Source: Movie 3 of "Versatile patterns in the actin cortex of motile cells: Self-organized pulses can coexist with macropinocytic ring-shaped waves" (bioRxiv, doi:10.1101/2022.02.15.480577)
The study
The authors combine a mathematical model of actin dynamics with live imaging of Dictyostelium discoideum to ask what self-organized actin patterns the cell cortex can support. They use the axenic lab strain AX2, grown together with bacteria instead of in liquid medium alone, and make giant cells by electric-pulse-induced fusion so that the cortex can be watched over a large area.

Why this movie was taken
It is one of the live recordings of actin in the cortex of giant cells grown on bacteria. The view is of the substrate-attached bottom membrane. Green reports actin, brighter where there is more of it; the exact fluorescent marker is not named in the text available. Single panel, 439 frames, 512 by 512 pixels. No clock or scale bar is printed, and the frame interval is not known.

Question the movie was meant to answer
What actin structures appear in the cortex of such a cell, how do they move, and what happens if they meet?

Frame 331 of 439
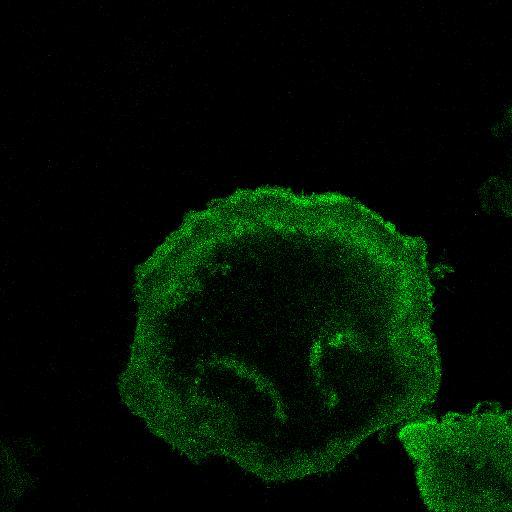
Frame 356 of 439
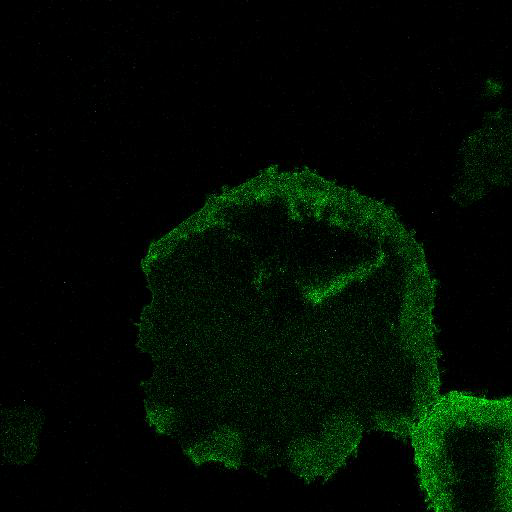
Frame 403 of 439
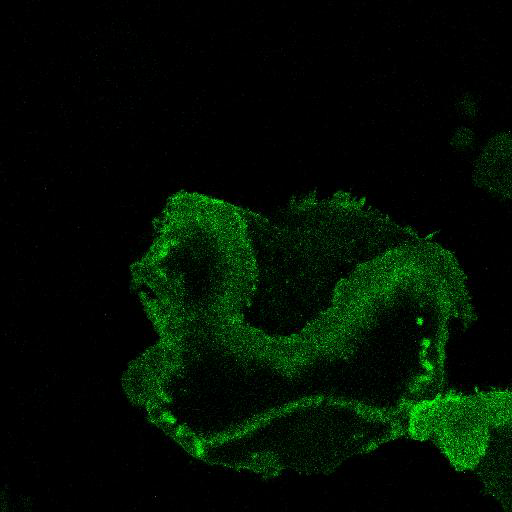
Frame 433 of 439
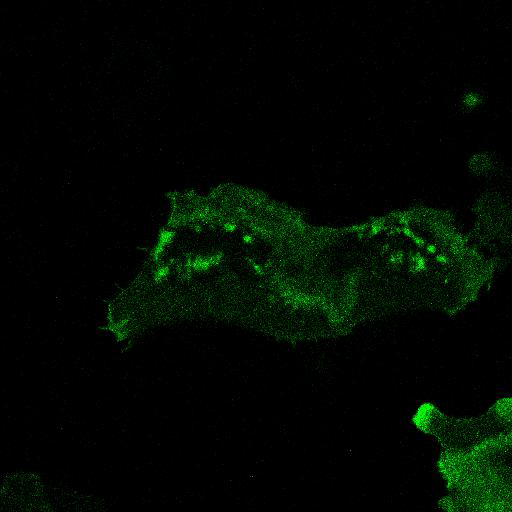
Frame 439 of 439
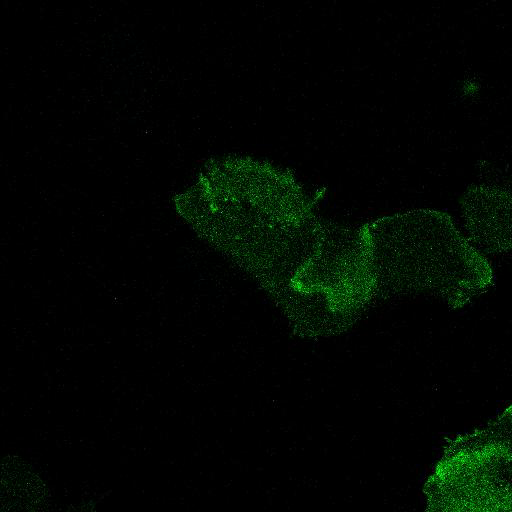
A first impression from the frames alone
The band backfires where the recovery front catches it and becomes a lasting compact domain. The recovery arc reaches the rear of the band, actin fills the gap, and the bridge then bulges backward into the recovered cortex. By frame 439 it is a compact, angular domain with dense edges, while both neighbouring pockets have closed. A simple pulse whose back catches its front should be extinguished. Here the catch-up point is the site that survives. Inference: cortex behind the recovery arc regained excitability while neighbouring band activity persisted. Compression or folding as the cell contracts could also concentrate actin there.

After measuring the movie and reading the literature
Lagging actin bridge spreads sideways, not backward
In one giant amoeba, where a thin actin pulse catches the back of a broad actin band, the joined patch survives to the end of the movie; its centre never moves backward after joining, but its right side later spreads sideways into cortex the pulse had just crossed.

First, what is missing: there is one focal event, no membrane or PIP3 marker, no matched site without a pulse, and the file ends while the patch is still changing. So cause is untested.

Giant Dictyostelium cells carry broad actin bands and thin fast pulses. Late in Movie 3 a band bends into a V with dark pockets on both sides, and a thin arc rises from the rear toward its apex. The first reader held that the apex then fired backward into recovered cortex and became a lasting domain.

The meeting is real. The arc fades and breaks near the band, a faint veil fills the gap (10.6 at frame 405, 23-30 at 407-413), and a dotted rear edge lights up about where the arc had reached. During that lighting up, at 414-418, 10-20 of 51 central columns jump rearward. That counts for the first reader, though the new edge does not clearly pass the arc's own position.

After that the centre does not go back. From frame 420 to 436, 0 of 48-51 columns move rearward in each three-frame test, and the ridge advances at 3.8 px per frame. The flanking arcs advance at 4.7-6.6, so the bridge falls behind and looks like a bulge.

My first draft went too far in calling the late shape mostly packing. Its zero count used a box the edge had left. Re-measured, the right edge advances sideways at 434-439 in 25 of 35 and 31 of 35 rows, while the cell margin just below is almost still, and the left edge withdraws. Right-side columns also move rearward at 424-428, but threshold jumps make those counts weak. So the first reader's inference that cortex behind the arc became excitable again gains some support; the word backfire does not. The cell also halves in area with near-constant patch signal, so compression helps shape the patch.

Among five pulse-meets-band episodes I viewed, a remnant survived in four (main 13-50, 264-290, 395-439; Movie 2 94-170) and was extinguished in one (main 340-366). These were chosen by eye. The upper-left lobe also survives at the focal time.

The source paper shows bands, pulses and head-on pulse annihilation in Fig. 3, and says bands split and coalesce; I found no account of a pulse catching a band in the text, Fig. 3 or the supplement. PMC3669376 already lists direction changes and broken waves forming separate closed ones. What is left is the contact of a thin pulse with a band's back, in one measured event: a modest new case of known wave behaviour.

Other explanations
(1) Strict backfiring, a new front shot rearward from the band's centre: contradicted from frame 420 (0 of 48-51 columns), but the 414-418 jump could be read as a brief local form. About 0.1. 
(2) Ordinary turning of a broken wave end, independent of the pulse's arrival: fits the right-hand spread and the left withdrawal; cannot be separated from the best explanation with one event and no control site. About 0.15. 
(3) Folding or compression only: box signal rises ~10% while cell area falls 79,391 to 35,772 px from 428 to 439, which fits, but gap filling at 407-418 occurs with the rear margin nearly still (y 473-471), and the right edge advances past a still margin at 434-439. As sole cause about 0.05; a membrane marker is needed and absent. 
(4) Focus or noise: coherent edges over 30 frames argue against; about 0.05 for a part played by height changes as the cell contracts.

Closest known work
Nearest: PMC3669376 (opened, passages). Its review of earlier experiments says wave fronts abruptly change direction, closed waves break into spirals that form separate closed waves, broken waves may shrink, and colliding fronts annihilate while enclosed regions fuse. Same: direction change, breaking into separate closed domains. Differs: cells recovering from latrunculin, no thin planar pulse catching a band from behind; that contact, in this one event, is all that is left as new. 
PMC2851664 (opened, passages): waves change direction, fuse and split, and the inner and external areas trade size. Same behaviours; no thin pulses in the passages read. 
PMC4639791 (opened, passages): backfiring as a pulse that splits, 'sending out a finger-like structure in the backward direction', in an electrochemical system; the focal centre does not do this from frame 420. 
PMC8942472 (not opened; title and abstract opening): waves in electrofused giant cells; a lead only. Giant-cell papers cited by the source were not returned by search.

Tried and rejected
Fixed-box count of new pixels: withdrawn for the focal site after about frame 426, because the edge leaves the box; its wider domain box gave 388-973 new px, which includes sideways and interior growth. Moving-edge control at main 266-280: noisy, 14-24 of 45-46 rows pass even between events and 34 of 46 at 274, so it is a weak positive control; the same noise weakens the right-side column counts at 424-428, where threshold jumps give medians of 17-34 px. Phase correlation of recovered cortex: near zero at 418-422 but 3-9 px at 412-418, when arcs lie in the box, and static noise can lock it; not used. Lowest-point tracking jumps to the cell margin at 433-435, so its gap (90 px at 418, 108 at 425, 86 at 430) is quoted only to 430. No puncta persist to serve as fixed marks at 430-439; the still cell margin was used instead, which does not prove the cortex itself was still. Row x-extents of the cell in a check take in a neighbour and were discarded. Possible turning at main 116-151 and 207-230 was viewed and not counted.

